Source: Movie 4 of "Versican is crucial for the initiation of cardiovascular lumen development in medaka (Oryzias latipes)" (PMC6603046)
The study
The authors used ENU mutagenesis in medaka (Oryzias latipes), a fish with transparent embryos that develop outside the mother, to screen for genes acting in embryonic heart and blood vessel development. They study one recessive mutant, called lht, which carries sequence changes in the 3'UTR of the gene for versican, an extracellular matrix proteoglycan, and compare it with wild-type embryos.

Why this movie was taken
It is part of the basic description of the mutant. It shows a living lht mutant embryo at 50 h post-fertilization (hpf) in greyscale transmitted light, with no fluorescent marker apparent. Another movie shows a wild-type embryo at the same age, and others show both genotypes at 85 hpf. It is a single panel; the first frame shows a low-magnification view and the last a much closer one, so view and magnification change during the movie. No clock, scale bar or labels are visible in the frames supplied; frame interval and playback speed are not stated.

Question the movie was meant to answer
What do the heart and circulation of an lht mutant embryo look like, and how do they behave, at 50 hpf?

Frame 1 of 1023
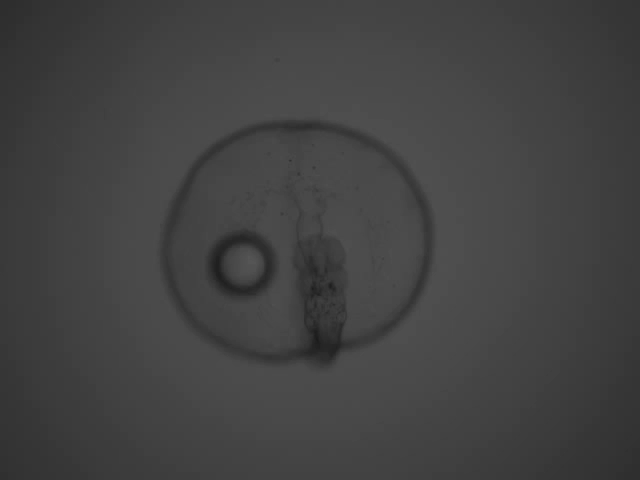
At about 50 hpf, a medaka embryo is normally starting its circulation: the heart has recently begun to beat and blood flow is just beginning. The heart is a simple tube of contractile myocardium around an endocardial lining, separated by cardiac jelly, an extracellular matrix containing versican. In medaka the inflow end lies forward of the head on the yolk. Blood leaves through the outflow into the aortae, runs along the trunk, and returns over the yolk surface in vitelline veins. The 3'UTR changes in lht could alter how much versican is made, and so heart shape or filling. The movie asks whether this mutant heart pumps and moves blood.

The embryo here lies on a large, clear yolk with one oil droplet. Its rounded head and pigmented body are in place, and the body bends away over the yolk edge, so general body formation has proceeded. From the head's front, two thin, wavy lines run forward onto the yolk, probably the walls of the heart tube or its inflow region, reaching a band of scattered cells or pigment there. That would make a long, slender heart, but without the wild type I cannot call it abnormal. Neither beating nor flow can be judged from one still, and no blood-filled vessel is obvious at this magnification.

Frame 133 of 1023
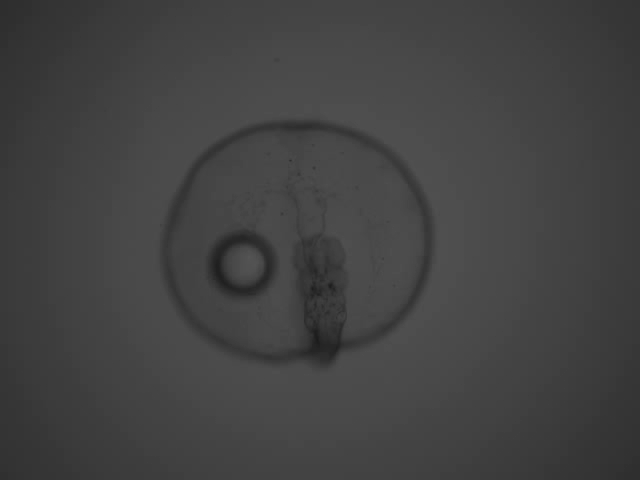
The heart of this mutant is beating, and each beat is a squeeze that travels from the yolk toward the head. The two lines in front of the head draw together and bow apart about every 18 frames, roughly eight times so far, while the head and oil droplet stay in place. This supports reading them as the walls of the heart tube. In each beat the waist forms partway along the tube, reaches the head margin some six frames later, and the yolk-side stretch is already reopening by then. In the current frame the yolk side is wide again and the waist lies at the head margin.

The myocardium is therefore excitable and conducts an orderly wave from inflow to outflow, as expected of a tube heart of this age, and it relaxes enough for the walls to spread between beats. Wall motion does not prove pumping: I see no clear column of blood cells in the tube or over the yolk, though pale early blood could be missed at this magnification.

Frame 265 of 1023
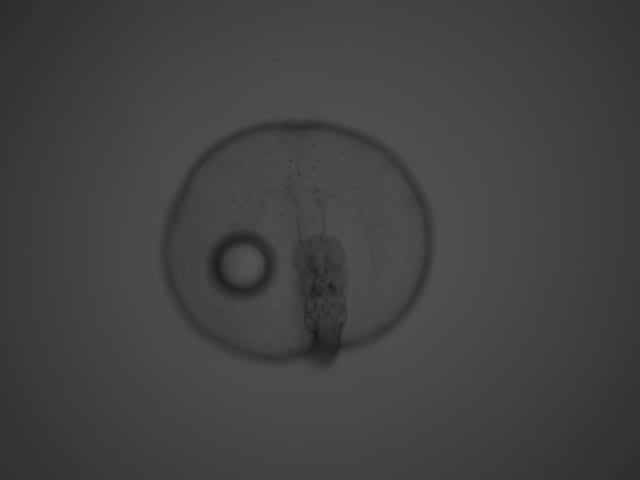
The mutant heart keeps beating at the same pace, with about seven more squeezes in this interval and no visible change in overall form. Intervals stay close to 18 frames, so the pacemaking region is firing regularly. Each squeeze still begins partway along the tube and moves to the head side, where the walls come closest together, and the current frame falls in the relaxed phase. The end on the yolk changes width very little, so the strongly contracting myocardium is probably the stretch nearer the head, while the yolk end may be a compliant inflow region or be held open by its attachment to the yolk.

Repeated reopening means that the myocardium recovers between contractions and that fluid can re-enter or shift within the tube. That fluid could be nearly cell-free plasma, because no column of blood cells is distinguishable in the heart or in the faint tracks over the yolk. The tube stays long and fairly straight, but whether versican-rich jelly has altered its shape needs the wild-type comparison.

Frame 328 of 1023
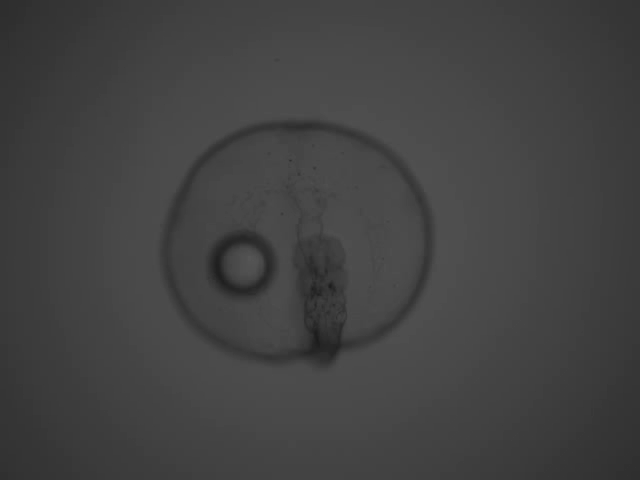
The heart's contraction is a travelling squeeze, repeated three more times at an unchanged interval of about 18 frames. A waist forms partway along the tube while the stretch beside the head bows out round. The narrowing then moves to the head margin as the yolk side reopens, the walls rest near-parallel for most of the cycle, and the next mid-tube waist is starting in the current frame.

That order, the same in every beat, shows mechanical activation passing from the yolk-side inflow toward the outflow. The contracting segment is probably pushing fluid ahead and distending the part that is still relaxed, which would explain the rounding beside the head before its own contraction.

Coordinated squeezing makes the missing blood column harder to blame on a silent heart; too few circulating cells, weak output or a blocked path all remain possible. I still see no blood cells moving through the tube or over the yolk.

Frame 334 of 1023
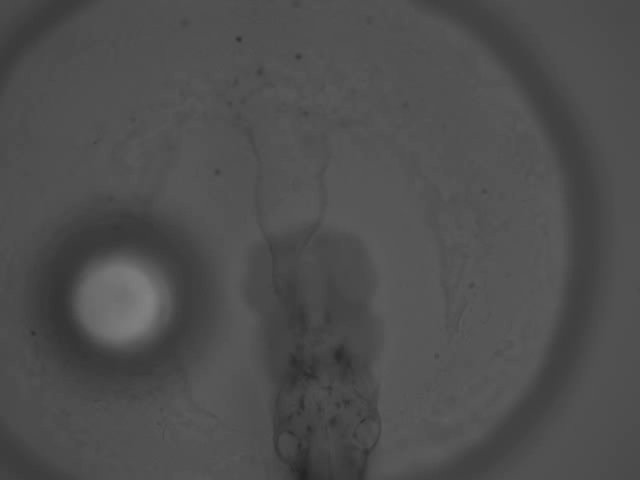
The closer view shows the mutant heart as a thin-walled tube with a wide lumen, open toward the yolk and tapering as it reaches the head. Its walls bow apart in front of the head, consistent with a filled, relaxed stretch. The enlargement comes from the change of view, so it is not dilation, and this brief interval adds nothing on beat direction or rate.

One wall continues past the front of the head, probably beneath it, so the outflow probably lies deeper than the head margin. At the yolk end the wall on the oil-droplet side flares outward. Faint granular bands spread sideways from this opening, with another along the yolk beside the head; these could be forming yolk vein walls or stationary cells.

The lumen still holds no distinct column of blood cells, even at this magnification, which favours few or no cells passing through, although pale cells may lack contrast. The paired otic vesicles flanking the rear of the pigmented region suggest that head patterning has proceeded.

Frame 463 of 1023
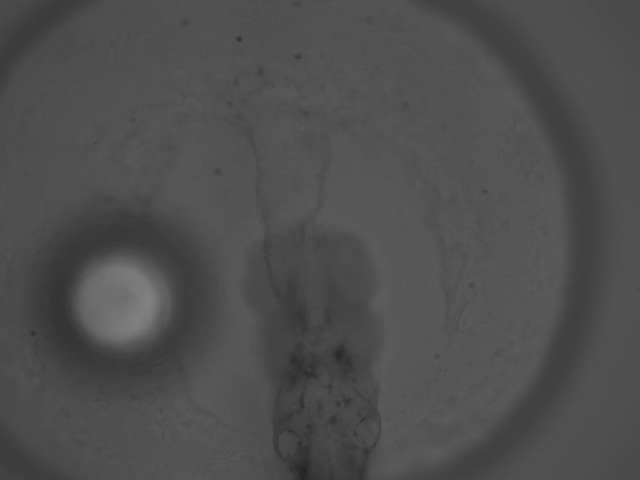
The mutant heart keeps beating, and the closer view resolves each squeeze as it runs from inflow to outflow beneath the head. Seven squeezes occur in this interval, one about every 19 frames. In each, the walls fold inward first on the yolk side, narrowing the tube by about a third; the fold reaches the head margin some eight frames later, and the wall under the head is drawn in last. In the current frame the yolk-side stretch has reopened and the narrowing is arriving at the head margin. Each level is narrowed for only about a third of the cycle, leaving ample time for the tube to refill.

The waist at the head margin comes and goes, so the taper I described last time was at least partly a phase of the beat. The wall away from the oil droplet moves nearly twice as far as the other, perhaps because the tube is seen obliquely or is beginning to loop. I can follow no blood cells through the lumen, and the granular yolk bands stay in place, so effective circulation remains undemonstrated.

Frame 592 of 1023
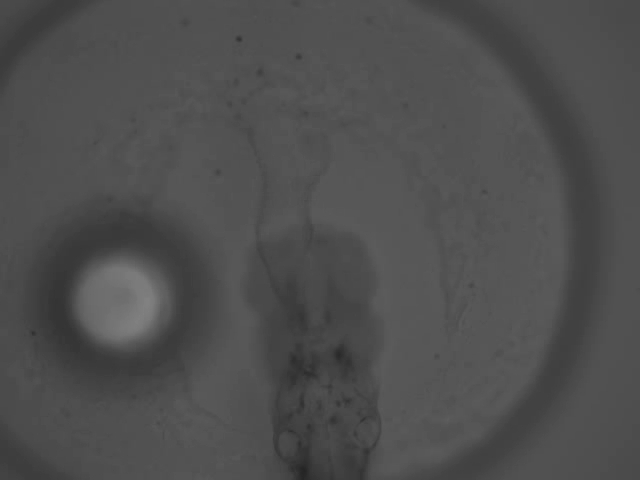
The mutant heart repeats the same cycle six more times, still one beat about every 19 frames, so its rhythm is regular and not erratic twitching. From the waist at the head margin, the tube relaxes until its walls run nearly parallel. The wall on the side away from the oil droplet then folds inward partway along, and the fold lengthens to the head margin, leaving a rounded shoulder on the yolk side; the current frame catches the next such fold beginning. The opposite wall bows slightly outward at the head margin just before its own turn to contract, probably because fluid is being displaced into the segment ahead.

The yolk side leads in every beat, so pacemaking activity probably sits at or near the inflow. The same wall folds more deeply each time, so the lopsidedness is probably a consistent feature of oblique viewing or early looping.

Contraction still brings no discernible blood cells through the lumen, and the granular yolk bands remain in place, so the beating heart is not visibly driving circulation of cells.

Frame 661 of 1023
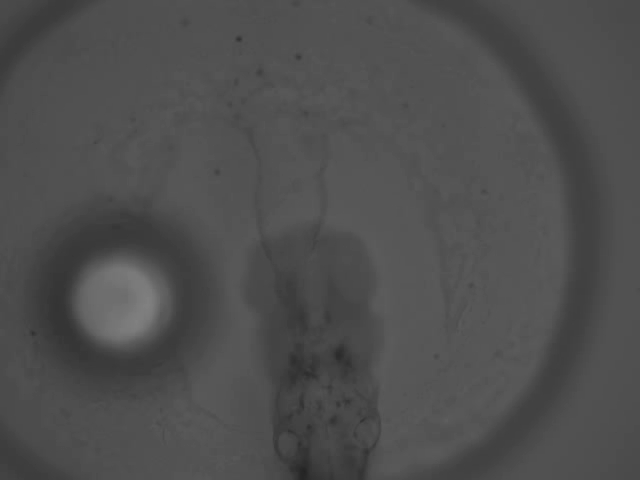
The mutant heart continues to beat in the same order and at the same interval of about 19 frames, completing four squeezes here. At the start, the far wall is folded in before the head while the opposite wall bulges at the head margin. The fold then passes to the head margin as the yolk side opens, and the tube returns to near-parallel walls before the next wave. In the current frame the tube is relaxed and wide. The yolk-side and head-side segments therefore contract in sequence, with a delay of nearly half a cycle between their narrowest moments; these are perhaps the future atrium and ventricle, shifting fluid between them.

The delay is spread continuously along the tube, with no abrupt step, so a slow peristaltic wave describes the beat better than two chambers pumping separately. Each segment reopens, showing that the myocardium relaxes, but no blood cells appear in the lumen and the granular yolk bands stay still. Wall motion is clear, whereas transport of cells remains undetected.

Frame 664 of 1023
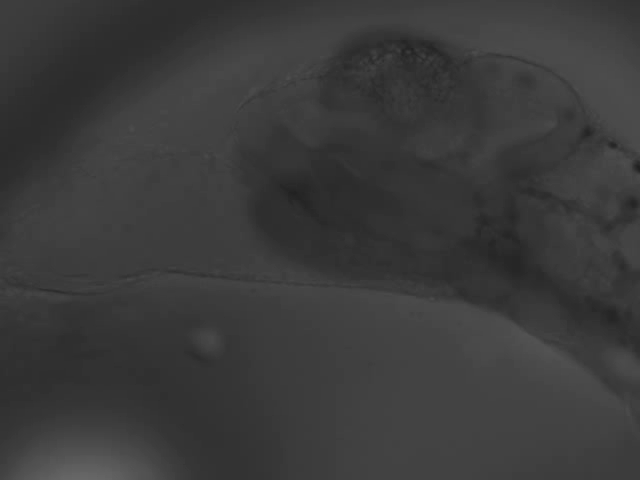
The mutant is now viewed from the side, so the abrupt change in form is a change of view and says nothing about a beat. The head stands above the yolk, and a thin-roofed chamber toward its back is probably the hindbrain ventricle, which supports reasonably advanced brain formation.

A clear space lies in front of the head. A thin line along its floor runs forward from beneath the head, rises at a small kink, and splits into two close strands farther out on the yolk. A faint, granular layer crosses higher up, from the front of the head toward the yolk. Together these could be the lower and upper walls of the heart tube seen in profile, which would make it deep as well as wide; alternatively, the space is pericardial cavity, with the heart lying flat along the floor line.

Either reading fits a heart passing beneath the head, but whether the space is enlarged needs the wild type. Contraction and flow cannot be read from this single side view, and no blood cells are distinct.

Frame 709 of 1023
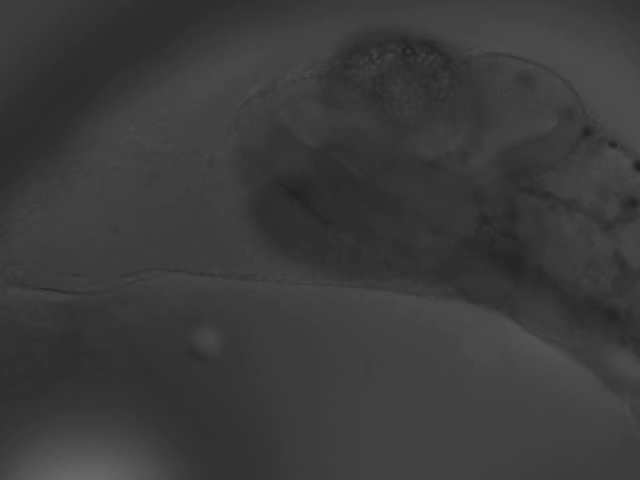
The mutant heart contracts clearly in profile, twice in this interval and about 22 frames apart. At each beat the floor line rises into a granular arch in front of the head, the yolk surface being drawn up with it. The faint layer above turns coarse and dips toward the arch in the same few frames, and a lighter strip spans the gap between them. The arch and the dip then move to the front of the head and flatten, leaving the smooth, kinked relaxed form seen now.

Upper and lower boundaries closing together and sharing one travelling wave are best explained as opposite walls of a single tube. Much of the space before the head is then probably heart lumen and jelly, and the heart is deep as well as wide. The granular look probably comes from shortening, thickening myocardium. Passive tugging of the pericardial lining remains possible.

The wave again runs from the yolk side toward the head. The walls approach without meeting in this plane, and I see no stream of blood cells between them.

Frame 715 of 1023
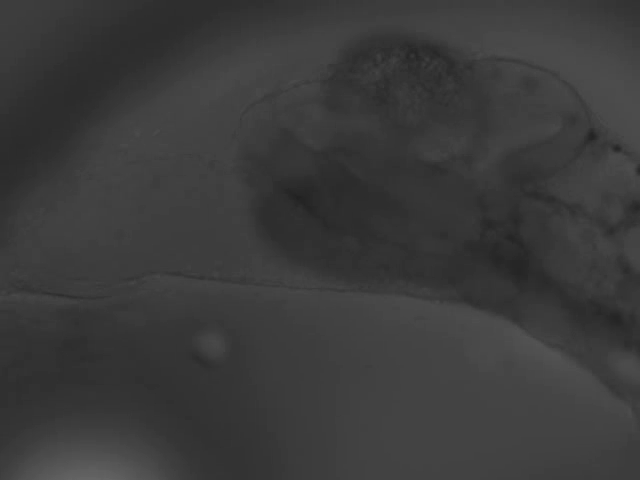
The mutant heart shows no contraction in this very short interval. Its wall stays a smooth line with a kink in front of the head, and the two close strands farther out on the yolk keep their arrangement. With beats about 22 frames apart and the last squeeze already past the head, the interval falls within one relaxed phase, so it cannot be read as a pause in the rhythm.

Head, pigment cells, heart line and yolk all jolt together and partly return, so the embryo or its mount is moving as a unit and the heart is not displacing its surroundings. Fine detail in the head softens at the same time, showing a change in focal plane. This whole-field jolt looks quite different from a beat, in which the two heart walls close on each other while the head and yolk inclusion hardly move. No moving blood cells are distinguishable.

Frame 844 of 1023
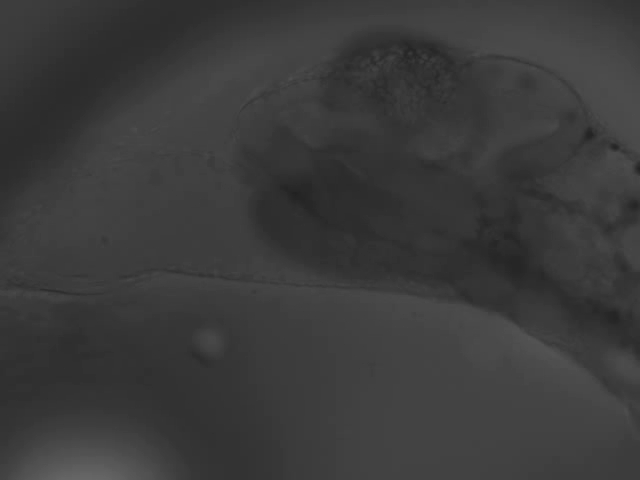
The mutant heart beats six times in this interval, one squeeze every 22 frames without a skipped beat. Each time, the floor line before the head lifts into a peaked arch and the granular layer above dips toward it, reducing the gap between them by roughly a quarter. Both deformations then slide to the front of the head within a few frames and flatten. For about two-thirds of each cycle the walls rest in the smooth, kinked form seen now.

This is the profile counterpart of the squeeze seen from above, so the tube narrows in depth as well as from side to side, as circumferentially shortening myocardium should make it do.

A small dark body in the space before the head moves with every beat: it jerks away from the head toward the yolk as the arch passes, then drifts back almost to its starting place. It could be a cell tethered to the wall or lining, or a loose cell washed to and fro; either way it makes no passage through the heart. No stream of blood cells is visible.

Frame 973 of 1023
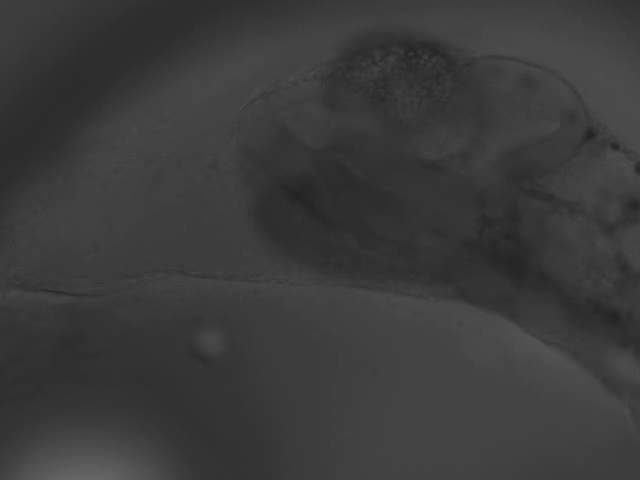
The mutant heart keeps its rhythm through six more beats, still about 22 frames apart. In each, the floor line peaks into an arch in front of the head while the granular upper layer dips toward it, and the squeeze then runs on to the head. The head and the yolk inclusion below move little, so this is local wall motion, although the adjoining yolk surface is pulled up with the arch. The current frame is late in relaxation, with the line beneath the head still slightly granular as it settles.

An unchanging interval and shape of beat mean that excitation and relaxation are stable over this stretch. Weak or failing rhythm is thus an unlikely reason for the lack of visible blood flow.

The small dark body before the head again jerks toward the yolk at every squeeze and returns. Over many beats it creeps slightly away from the head, opposite to forward pumping, which favours a tethered cell or to-and-fro fluid motion over a circulating cell. No blood cells can be followed along the heart, yolk or head tissue, so pumping of blood remains undemonstrated.

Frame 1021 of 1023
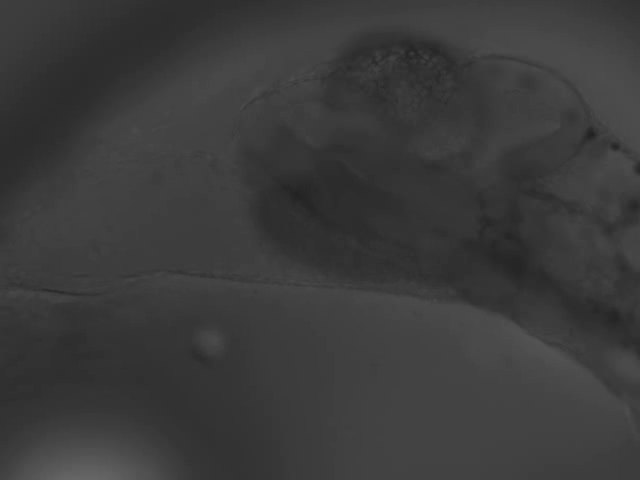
The mutant heart is still beating at the end of the movie, with two more squeezes at the same interval of about 22 frames. In each, the floor line rises into a granular arch and the granular layer above dips toward it. The deformation reaches the front of the head a few frames later, appearing as unevenness nearer the head, and the smooth, kinked form returns, as in the current frame. The head and the yolk inclusion hardly change, so focus drift does not explain this.

The two layers have now closed and reopened together in every beat of the side view, which strongly favours the lower and upper walls of one wide tube, with part of the space being heart lumen and jelly. A tug on the cavity lining is a weaker alternative.

The dark body still rocks with the beat and goes nowhere, and no blood cells can be followed. The mutant heart therefore contracts in a regular wave toward the outflow, whereas effective circulation, and any versican-related defect, remain unproven here.

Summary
At about 50 hpf a medaka heart is normally a myocardial tube around endocardium and cardiac jelly, drawing fluid from the yolk and expelling it beneath the head. With no clock, times are frame numbers. In this lht mutant, two thin walls in front of the head squeezed together about every 18 frames from the start to frame 331, every 19 frames in the closer view (333–663), and every 22 frames in the side view (665–1023). Within each view the interval was nearly constant. In every beat the narrowing began on the yolk side and travelled to the head margin, taking about eight of 19 frames in the closer view, with the tube narrowing by about a third and then reopening. From frame 664 the side view showed the same beat in profile: 16 times, a floor line arched up while a granular layer above dipped toward it, and both moved to the head. These are probably the lower and upper walls of one deep tube. No stream of blood cells was distinguishable at any stage; one small dark body rocked with each beat without passing through.

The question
The movie answers largely for the heart and only partly for the circulation. This mutant has a long, fairly straight, thin-walled heart tube that beats regularly as a wave from inflow to outflow, seen both from above and from the side. Circulation is not demonstrated: the yolk bands where veins should form stayed still. In the wild-type movie at the same age, cells stream clearly along a vessel on the yolk toward the front of the embryo, so the contrast suggests that lht lacks normal cell flow. The mutant images have lower contrast and heavier compression, so pale cells or cell-free plasma flow could be missed. The wild-type heart beats about every 15 frames, but with unstated frame rates and one embryo each, a slower mutant rate is only a suggestion. The wild type is also shown in a different orientation, so tube width and straightness cannot be compared directly, and nothing here links a feature to versican.

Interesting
First, the heart contracts in an orderly wave without visible cell transport, whereas wild-type cells are already moving. Blood cells may be few, still held at their site of origin, or blocked by veins that have not opened, or output may be weak. I am confident of the beating, but not that flow is absent. Tracer beads injected into the circulation, high-speed imaging and a blood-cell reporter, in both genotypes, would separate these.

Second, a small dark body before the head jerks toward the yolk at each squeeze and then returns (frames 677–1021). It may be a cell tethered to the wall or lining, or a loose cell carried by to-and-fro flow, which would mean that forward output is partly lost. My confidence is low. Labelled cells or beads followed at high speed, with an endocardial reporter, would test it.

Third, the space before the head is large in profile, and its floor and upper layer close together at every beat. It is probably largely heart lumen and jelly, although pericardial cavity with excess fluid could contribute. From above, the wall away from the oil droplet also moves nearly twice as far as the other, from early looping, uneven contractility or oblique viewing. Myocardial and endocardial reporters in optical section, with versican and hyaluronan staining in mutant and wild type, would identify the boundaries.

